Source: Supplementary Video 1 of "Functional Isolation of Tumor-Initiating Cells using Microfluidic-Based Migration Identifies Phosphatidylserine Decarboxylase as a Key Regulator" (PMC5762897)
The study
The authors built a microfluidic chip that sorts human breast cancer cells by how they migrate, so that the sorted cells can be recovered and tested for tumour-initiating ability and gene expression.

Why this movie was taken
It shows the migration assay running. The cells are unlabelled and seen in transmitted light; no fluorescent marker is shown. They are probably SUM159 (the line in the matching figure), but the movie caption does not say. No gene has been altered as far as stated. Cells are loaded in the main channel (40 µm high), here apparently the strip at the top, at the mouths of parallel collagen-coated migration channels (30 µm wide, 5 µm high, 1 mm long; only part of the length is in view). The vertical bright lines are channel edges. Serum, the attractant, is added at the far end, presumably below the view; the loading side has serum-free medium. The authors boxed two channels, blue and red, to compare the cells there. The clock runs from 00:00 to 20:20, taken as hours:minutes. The scale bar length is not stated for the movie.

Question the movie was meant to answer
What do individual cells placed at the channel entrances do over time in a serum gradient, and how do cells compare with one another?

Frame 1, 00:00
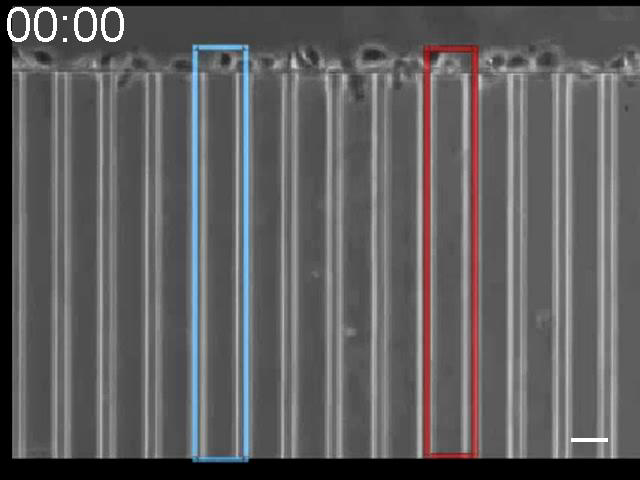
These are human breast cancer cells, probably the mesenchymal-like line SUM159, at the mouths of collagen-coated channels that lead toward serum. In other work on such cells, receptors for serum factors (growth factors, lysophospholipids) feed PI3K and Rac, which drive Arp2/3-branched actin at the leading edge. Integrins grip the collagen, and RhoA and myosin II pull in the rear. The 5 µm ceiling is lower than a rounded cell, so to enter, a cell must flatten and probably deform its nucleus, its stiffest part. The 30 µm width leaves room to spread sideways. The assay therefore tests polarisation, entry under confinement and persistence together, and parallel channels let individual cells be compared within one population that carries no stated genetic change.

At the start, the cells line the entrances in a nearly continuous row, many of them compact with bright phase rims, as expected of cells that are still thick and little spread. A few have dark extensions just inside the mouths, so some have probably begun probing or entering. Beyond that, the channels hold no clear cells, including both boxed ones, each with cell material at its mouth. The gradient itself is invisible, and no movement can be judged yet.

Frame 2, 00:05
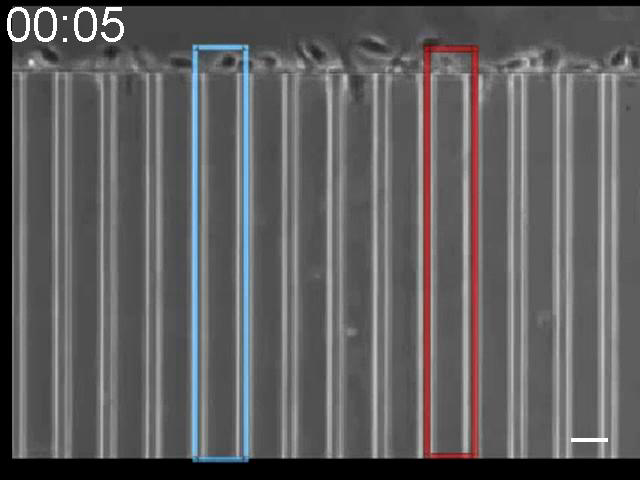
Over these five minutes the cells rearrange at the entrances but none clearly commits to a channel. Several change shape in the tall loading channel: the compact dark cells just beyond the red box become lower and more drawn out, and the large cell between the two boxes lengthens and tilts, shifting slightly away from the barrier. The dark cell at the top of the red box also now sits a little farther from its mouth.

Such fast change fits actin protrusion and cortical contraction remodelling cells that are still weakly attached, before integrin adhesions mature. Residual flow or a small focus shift could also move or reshape loosely held cells, so this is not yet evidence of chemotaxis.

The dark extension inside one mouth between the boxes persists without clear advance, which suggests probing or an early hold under the low ceiling. Both boxed channels remain empty beyond their mouths, so their cells cannot yet be ranked.

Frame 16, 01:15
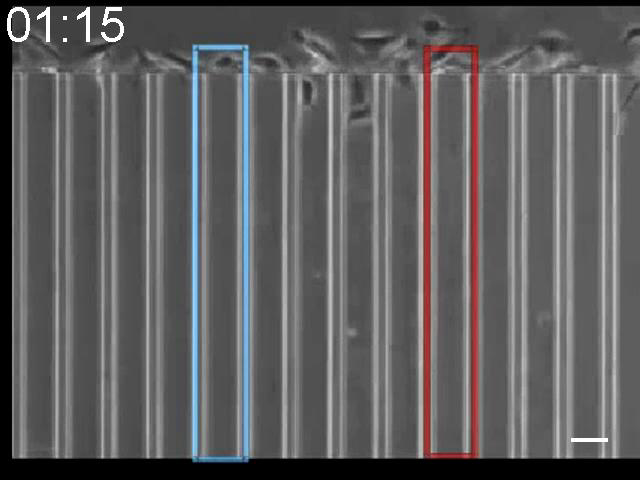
Some of the cells now commit to their channels while others stay at the entrance, so differences between individuals begin to show. In the loading channel, many compact cells have flattened and elongated, as expected when integrin adhesions mature and actin protrusion spreads the cell.

Between the boxes, two neighbouring channels now hold dark cell material past their mouths. One of these is where the early extension sat, and its front now lies deeper and ends in a dark band across the channel with a pale margin, probably a broad lamella, which supports the earlier idea of a hold under the low ceiling. A slender cell at the far edge of the field also reaches in along a wall. These fronts appear abruptly between 01:05 and 01:15 after almost static frames, so video compression may have hidden slower entry and speeds cannot be read.

The boxed cells spread at their mouths without clearly entering. Entry toward serum fits chemotaxis, but random exploration could also produce it.

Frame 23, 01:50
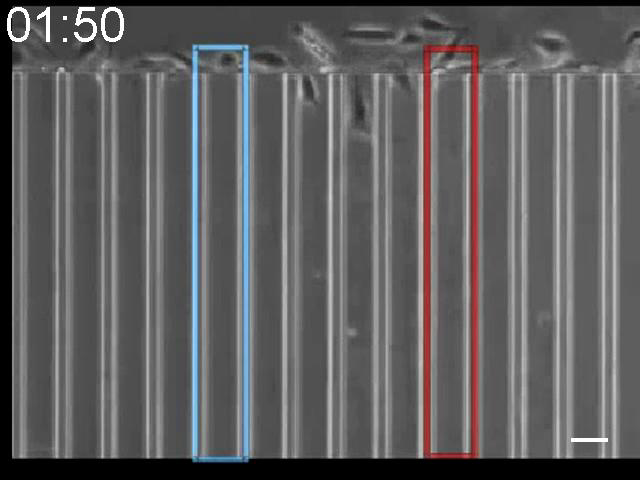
The leading cell, between the boxes, now looks polarised along its channel and is pulling its body in under the low ceiling. Its dark material, previously a column with a separate crosswise band ahead of it, has become one long wedge that narrows back toward the entrance, and the pale margin ahead, still probably a lamella, lies roughly 10-15 µm deeper if the channel is 30 µm wide. This would fit Rac-driven protrusion at a broad front with myosin II contraction drawing in the rear, but the nucleus cannot be identified.

The cell in the neighbouring channel has tilted off the wall with little advance, and another probes the mouth beside the red box. The slender extension at the field edge is gone; it either retracted or was partly a compression remnant, so I would no longer count it as an entry.

In the loading channel, cells elongate and reorient, and the boxed cells change shape without entering. The picture updates almost entirely between 01:40 and 01:45, so these changes cannot be timed.

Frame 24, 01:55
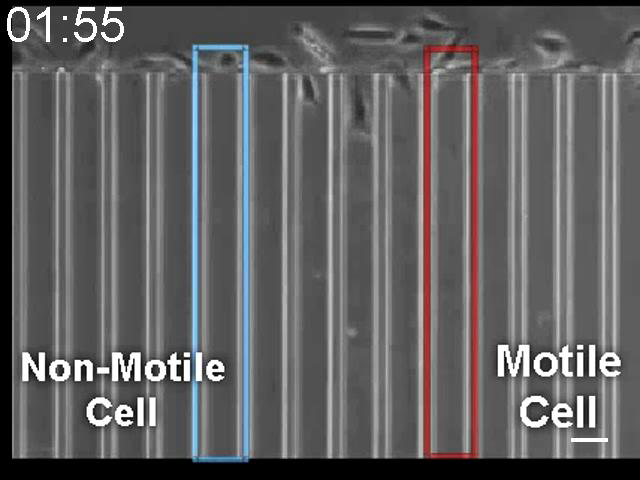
The cells show no visible change over these five minutes: the leading cell keeps its wedge shape and pale front, its neighbour stays tilted just past its mouth, and both boxed cells remain at their entrances. Compression may be holding the picture still, so this does not show that protrusion has paused.

What is new is the authors' naming of the blue-boxed cell as non-motile and the red-boxed cell as motile. Nothing in the cells' behaviour so far separates them, so the names presumably come from the rest of the recording. "Non-motile" probably means failing to migrate down the channel, since the cell at the blue mouth has already changed shape and so can remodel its cytoskeleton.

If the two do diverge under nominally the same gradient and ceiling, differences in polarity signalling, contractility, adhesion or nuclear stiffness could explain it, but so could cell-cycle stage, crowding or starting position.

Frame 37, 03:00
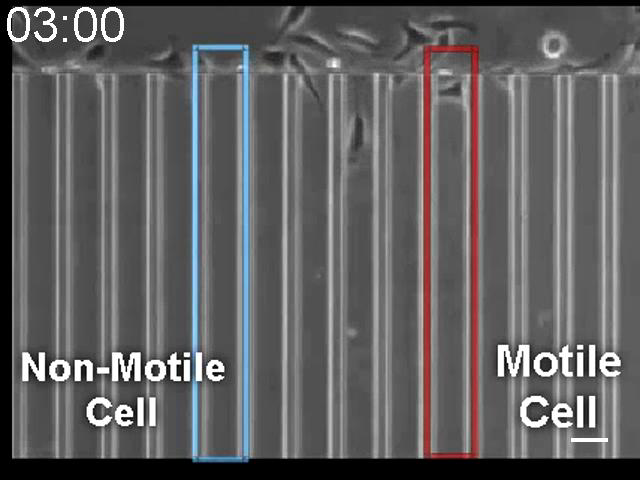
The two boxed mouths now diverge: the red-boxed cell enters its channel, while the blue mouth loses its visible cell. The red cell leads with a blunt front spanning the channel by 02:30, and dark body material follows by 03:00, with a pale margin ahead. This order fits a Rac- and Arp2/3-driven lamella gripping collagen first, then myosin II drawing in the thicker body, probably including the nucleus. At the blue mouth, the compact body seen until 02:00 is gone by 02:05, leaving only pale material with the channel empty beyond, so that cell either spread very thin or moved away.

The cell that entered earlier has moved its whole dark body away from the entrance, so its rear has probably released most of its adhesions. Its front gains about 25 µm in 65 minutes if the channel is 30 µm wide, though stepwise picture updates make this only an average. Its neighbour sends in a thinner, longer process while its body seems to stay outside, and the cell probing beside the red box largely withdraws. Protrusion alone therefore does not ensure entry.

In the loading channel, one cell has rounded into a bright ring, possibly for mitosis, though detachment or death is also possible.

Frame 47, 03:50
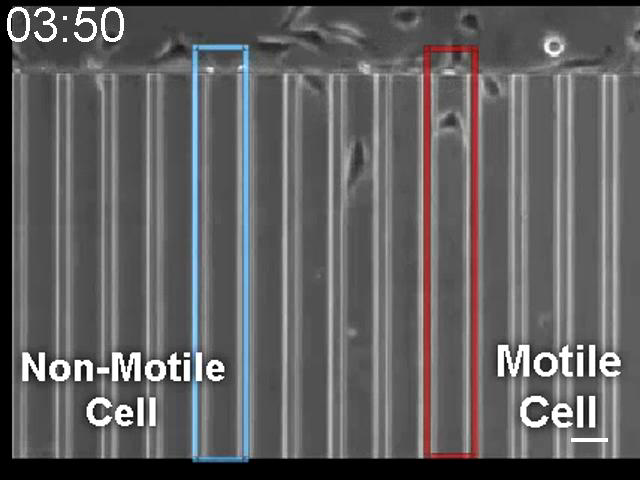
The red-boxed cell has fully entered and now migrates as a confined, polarised cell. Its dark body lies about 30 µm deeper after 50 minutes (taking the channel as 30 µm wide), with clear channel behind it, so its rear has probably released the entrance. The body narrows toward the rear while pale margins reach ahead along both walls. That fits wall-guided lamellae pulling through integrins, with myosin II drawing up the rear. The earlier leader advances by a similar distance, so both cells persist toward serum, although stepwise picture updates hide any pauses.

Entry also proceeds elsewhere. Just beyond the red box, a new cell extends a process by 03:25, then shows a compact body inside by 03:50. The slender neighbour of the leader shortens and thickens just inside its mouth, probably bringing in its body, though partial retraction is possible. The blue-boxed channel remains empty. The rounded loading-channel cell shows no division, leaving mitosis unconfirmed.

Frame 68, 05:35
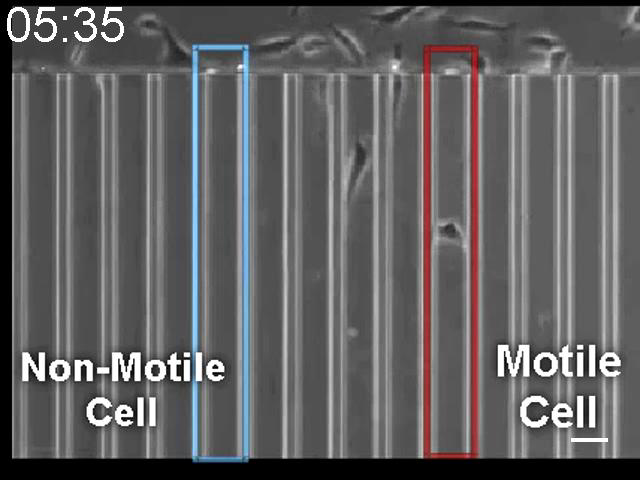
The red-boxed cell has become the fastest migrator, gliding about 100 µm deeper in 105 minutes (roughly 1 µm/min, taking the channel as 30 µm wide). It stays compact, with a pale front spanning the channel and no long tail, so protrusion and rear release are probably well coupled. The earlier leader stops and turns back: its body shortens and thickens by 04:15 after gaining some 15 µm, then from about 05:05 slips back a similar distance while a thin process still points toward serum. My earlier claim that it persists toward serum therefore no longer holds; lost polarity or weak front adhesion could explain the change.

Entry is also reversible. The cell just beyond the red box thins and withdraws, and the leader's neighbour loses its compact inside body, then sends in a thin process again. Between leader and red box, another cell begins reaching in along a wall. The blue-boxed channel stays empty.

The rounded loading-channel cell elongates by 04:45, becomes two bright bodies by 05:05, and two spreading cells lie there by 05:35, which strongly supports mitosis. Cell-cycle stage could therefore contribute to who migrates when, but a division outside the channels does not show that it does.

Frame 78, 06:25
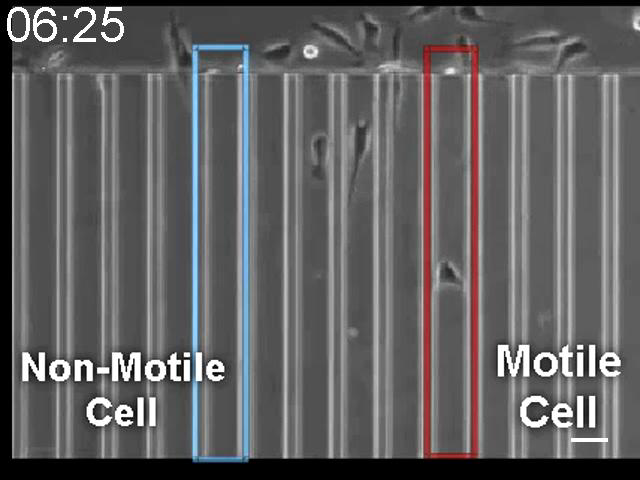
The red-boxed cell keeps migrating efficiently toward serum, while the earlier leader keeps losing ground. The red cell's body gains about 40 µm in 50 minutes (taking the channel as 30 µm wide), close to its earlier speed. It narrows toward the rear behind a broad pale front, as expected if front protrusion and rear release stay coupled.

The leader's dark body moves another 12-15 µm back toward the entrance while a thinning process remains on the serum side. This continued reversal suggests that its dominant protrusion or traction has switched ends despite the same nominal gradient. In other work, neutrophil-like cells in channels could be reoriented when weakly polarised, whereas strongly polarised ones resisted (PMC8595366), so this cell may have been weakly polarised.

Its neighbour, whose earlier attempts failed, now enters fully, so withdrawal is not a lasting verdict on a cell's motility. Its compact body appears inside by 06:00 and lies about 70 µm deep by 06:25, with a dark knob ahead on a narrow neck, possibly a swollen leading process.

The blue-boxed channel stays empty, though a cell beside it stretches toward the adjoining mouth and probably probes inside. Another loading-channel cell has rounded brightly; mitosis is possible but unproven.

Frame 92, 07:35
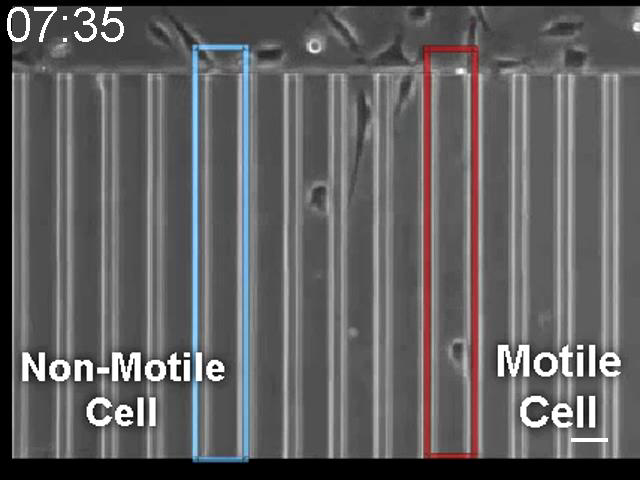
The red-boxed cell keeps its speed while changing how it moves. It travels about 70 µm toward serum in 70 minutes (30 µm width assumed), first as a broad crescent whose front spans the channel, then by 07:10 as a narrower body against one wall with a thin pale margin ahead. Persistence therefore does not depend on one front shape.

The leader's former neighbour gains about 45 µm by shortening and stretching: its leading knob merges into one body by 06:50, it elongates along a wall, then compacts deeper by 07:35. This fits alternating protrusion and myosin II-driven contraction.

The former leader moves another 20-25 µm back, but its serum-side tip stays put, so its process lengthens. That tip now probably acts as an unreleased, integrin-anchored rear, which strengthens the case for reversed polarity.

Between it and the red box, another cell brings its body inside by 07:10. The blue-boxed channel stays empty, but its mouth gets a new visitor: the cell beside it withdraws its probe from the adjoining channel by 07:10 and lays one end across the blue mouth at 07:35, where no cell body has been visible since 02:05. The rounded loading-channel cell remains undivided, making detachment or death more plausible.

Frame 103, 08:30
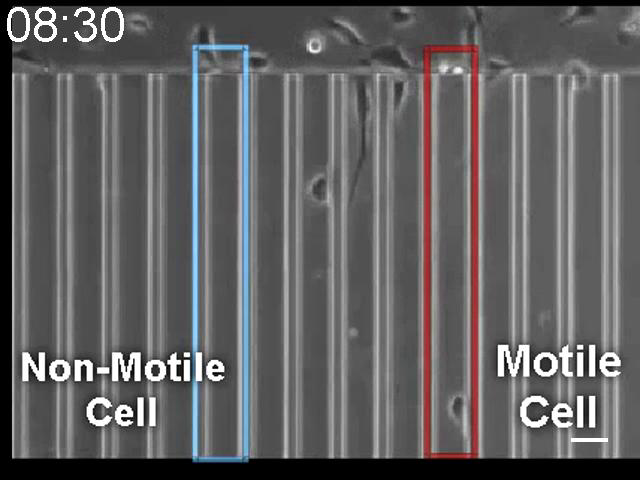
The red-boxed cell keeps its polarity while the other cells inside channels stall or reverse. It travels almost 50 µm toward serum in 55 minutes (30 µm width assumed), still near 0.9 µm/min, hugging one wall with a compact body. Front protrusion and rear release therefore probably remain coupled deep in the channel.

The former leader's dark body now reaches the mouth while its thin serum-side tip still holds, as expected of an anchored rear under tension in a reversed cell. Its former neighbour stops advancing and slips back some 8 µm, rounding against one wall with a pale margin on the opposite side; it has probably lost its single dominant front. The cell nearest the red box stretches, then shortens just inside its mouth without progress.

Beyond the red box, a loading-channel cell reaches the barrier by 08:10 and spreads a rounded pale margin, probably a lamella, at a mouth by 08:30. The blue-boxed channel stays empty; the elongated cell that came from the side keeps its tip at that mouth while its body stays in the loading channel.

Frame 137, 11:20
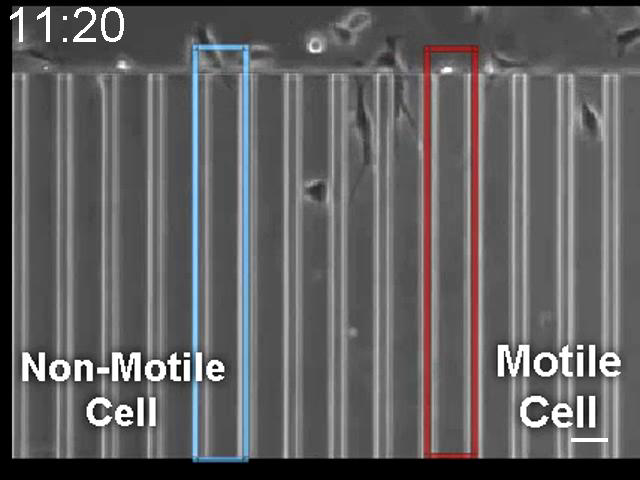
The red-boxed cell completes its run across the visible field: it gains about 30 µm by 09:00, still near 1 µm/min (30 µm width assumed), then is gone by 09:20, so it has presumably continued toward serum.

Beyond the red box, the cell that spread a lamella at the mouth now enters. It slides in along a wall by 09:00, compacts by 09:55, then stretches obliquely across the channel by 10:50, lying only about 45 µm deep. Its slow advance suggests that passing the low ceiling does not guarantee fast migration.

The former leader's thick body shifts back toward serum, so its thin tip was not simply a trailing rear and its polarity probably remains unstable. Its former neighbour rounds and respreads without net progress, while the cell nearest the red box extends a long process across its channel.

The cell that reached the blue mouth from the side now probes just inside from 08:55, without its body following. It is probably not the cell that started there, so this shows what a second cell does at the same mouth: it can protrude but does not yet enter. The rounded loading-channel cell remains undivided after about five hours, making normal mitosis unlikely.

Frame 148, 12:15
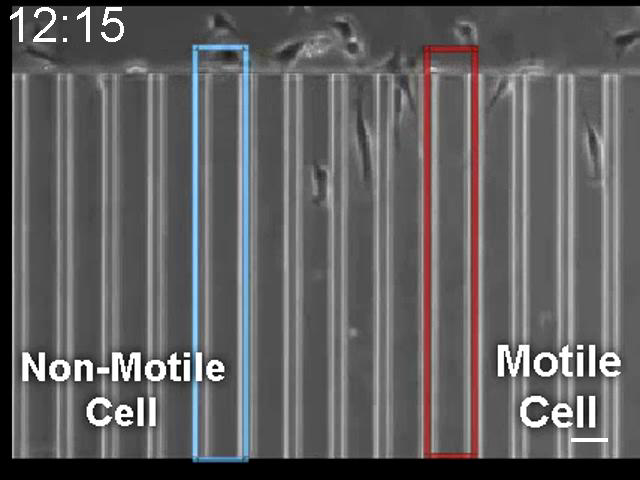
The cells still inside channels spend this interval reshaping, and only some turn it into progress toward serum. Well beyond the red box, the slow entrant swings from an oblique shape into a spindle along one wall and moves about 25 µm deeper (30 µm width assumed), roughly 0.5 µm/min, so a slow cell can gain pace once aligned. The former leader also slims into a straight spindle and shifts modestly serumward as its thin tip shortens. Its former neighbour stretches along a wall without net gain, consistent with cycles of protrusion and myosin II contraction.

Entry stays tentative elsewhere. The cell nearest the red box largely withdraws its long process, while one just beyond the box sends in a thin, oblique process. At the blue mouth the probe withdraws, and from 11:30 a compact, then broad, dark body sits there, so the newcomer has probably brought its body up to the entrance.

The long-rounded loading-channel cell loses its ring shape by 11:55 and becomes an irregular, granular patch beside other cells, which leaves death, respreading or very late division all open.

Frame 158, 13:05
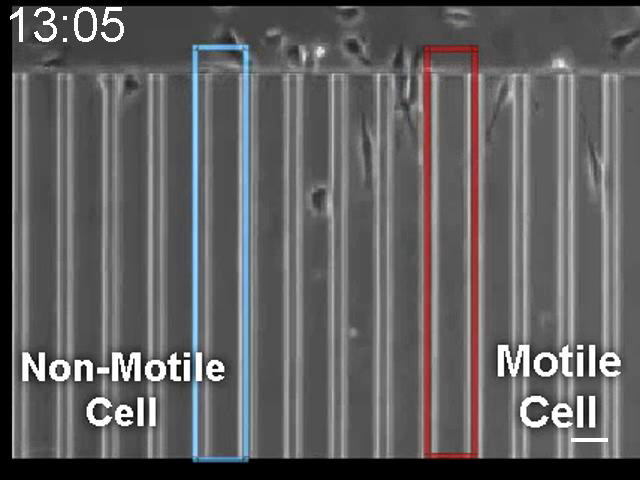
Several cells now turn reshaping into entry or advance toward serum. Nearest the red box, a cell that had largely withdrawn its process brings thick dark material about 30 µm inside (30 µm width assumed), with a forked tip ahead, though a second cell may be overlapping it. Just beyond the box, another lengthens its oblique process, and on the far side of the blue box a new cell slips its compact body through a mouth after 12:50. Repeated probing can therefore end in entry.

The former leader's neighbour shortens and its centre lies about 15 µm deeper, as expected if myosin II draws up the rear while the front holds. The slow entrant stretches serumward with a thin trailing tail, while the former leader gains little. The blue-boxed channel stays empty.

In the loading channel, the granular patch resolves into small bright bodies by 12:40. This could be death-related fragmentation or late division. Another cell rounds brightly at the barrier, perhaps for mitosis or by detaching.

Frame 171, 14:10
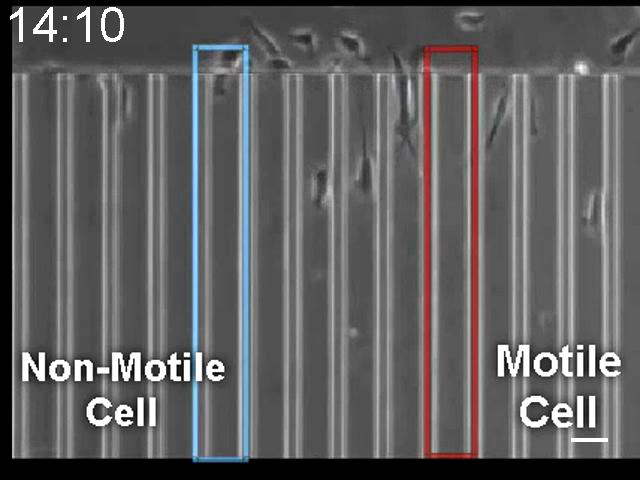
The cell now at the blue mouth gets beyond probing. By 14:00 dark material broader than the earlier probe lies some 15-20 µm inside (30 µm width assumed) while other material remains at the entrance. Because this cell seems to have arrived from the side, its entry begins only hours after its first probe, and it cannot tell us whether the cell that started here was unable to enter.

Elsewhere, cells draw their bodies serumward. By 13:40 the slow entrant has lost its thin tail and compacted; its centre then ends about 40 µm deeper and its front about 20 µm deeper. This fits rear adhesions releasing under myosin II tension. The former leader's body also shifts about 25 µm, leaving a thin tail, while its neighbour only re-elongates. The forked cell nearest the red box advances with its rear still outside, and the cell just beyond the box thickens inside.

In the loading channel, spread cells replace the small bright bodies by 13:40, which favours late division or respreading over the fragmentation I suggested. The other bright cell stays round and shifts along the barrier, so it is probably weakly attached.

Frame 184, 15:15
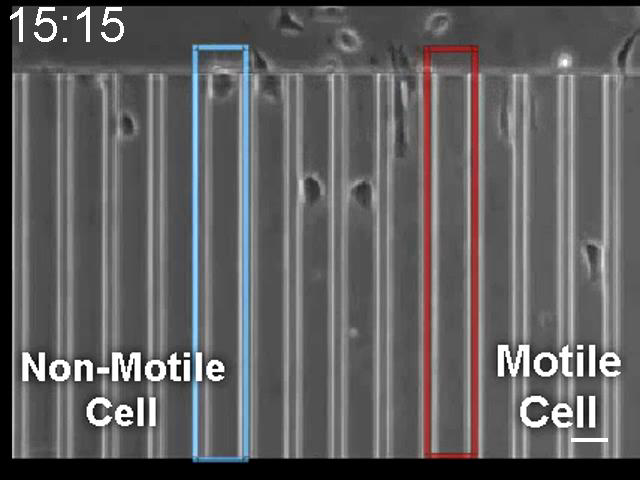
The cell at the blue mouth now brings most of its body inside. Its two dark parts resolve by 15:15 into one rounded, pale-rimmed body just beyond the entrance, so it can pass the low ceiling, though slowly and without a clear polarised front. A cell beside it slips dark material into the adjoining mouth.

The slow entrant compacts by 14:20, then advances; its centre gains about 40 µm in 65 minutes (30 µm width assumed). The former leader loses its thin tail by 14:20 and gathers into a wedge, as expected when rear adhesions release under myosin II tension, but then hardly moves. Its neighbour compacts without net gain, so contraction alone does not produce migration. Beyond the blue box, the newer entrant rounds up about 20 µm deeper.

Nearest the red box, the forked tip becomes a single blunt front by 14:55, probably one protrusion winning, while the rear stays outside. The cell just beyond the box retracts its oblique process and realigns along the opposite wall, with its body now inside.

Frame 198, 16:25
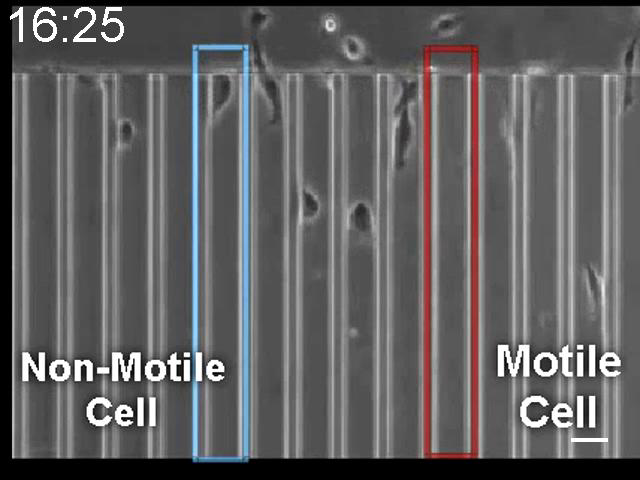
The cell just inside the blue mouth now takes on an axis. By 15:40 its rounded body has become a wedge, and by 16:25 it is a teardrop along one wall, its narrow end reaching about 10-15 µm deeper (30 µm width assumed). It is therefore probably polarising, though its body has barely travelled.

Wall alignment also accompanies entry elsewhere. The cell beside it stretches into a spindle through the adjoining mouth, mostly after 16:00, with its rear still outside, and a cell at the far edge reaches in. Just beyond the red box, the cell that realigned lies flattened along its wall about 50 µm deep. Nearest the red box, the dark material outside is gone by 16:25 and two lobes joined by a narrow neck lie inside, either a rear drawn in by myosin II or a second cell following.

The former leader resumes, gaining about 20 µm behind a broad pale margin, probably a renewed lamella, and its neighbour gains about 15 µm, so their stalls were pauses. The slow entrant slims and gains about 20-25 µm.

The bright cell at the barrier elongates, then flattens, favouring respreading, though division is not excluded.

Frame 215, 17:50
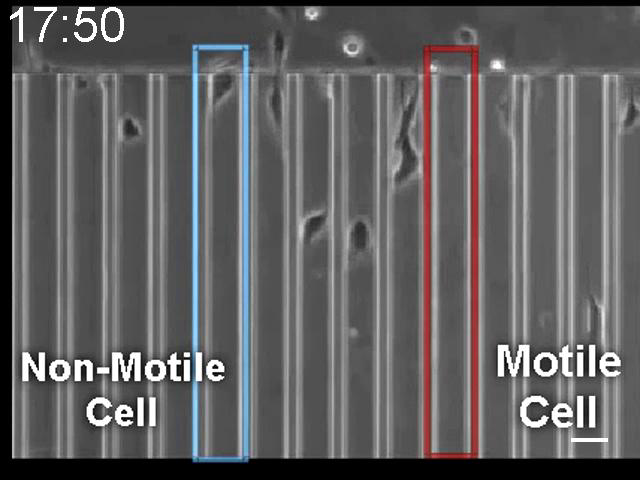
Entry and sustained migration separate further: most cells already inside gain ground, while the cell in the blue mouth does not convert its new axis into travel. It shortens back into a wedge near the entrance, so the polarisation I inferred was probably transient, with weak front traction possible. The newer entrant beyond it also only changes shape, and the cell flattened along its wall just beyond the red box drifts about 10 µm back toward its mouth.

Nearest the red box, the two lobes stretch into a long chain. Its deeper body moves some 15-20 µm serumward behind a broadening pale front (30 µm width assumed), while its tail still reaches the mouth. This fits frontal protrusion outpacing rear release, though two cells remain possible. The former leader and its neighbour gain about 15-20 µm. The neighbour first narrows against the wall, then turns oblique. The slow entrant gains about 25 µm, and the far-edge cell brings its body inside by 17:20.

At the barrier, the flattened cell appears to become a small, very bright, displaced body, which weakens my respreading reading and favours poor attachment or death.

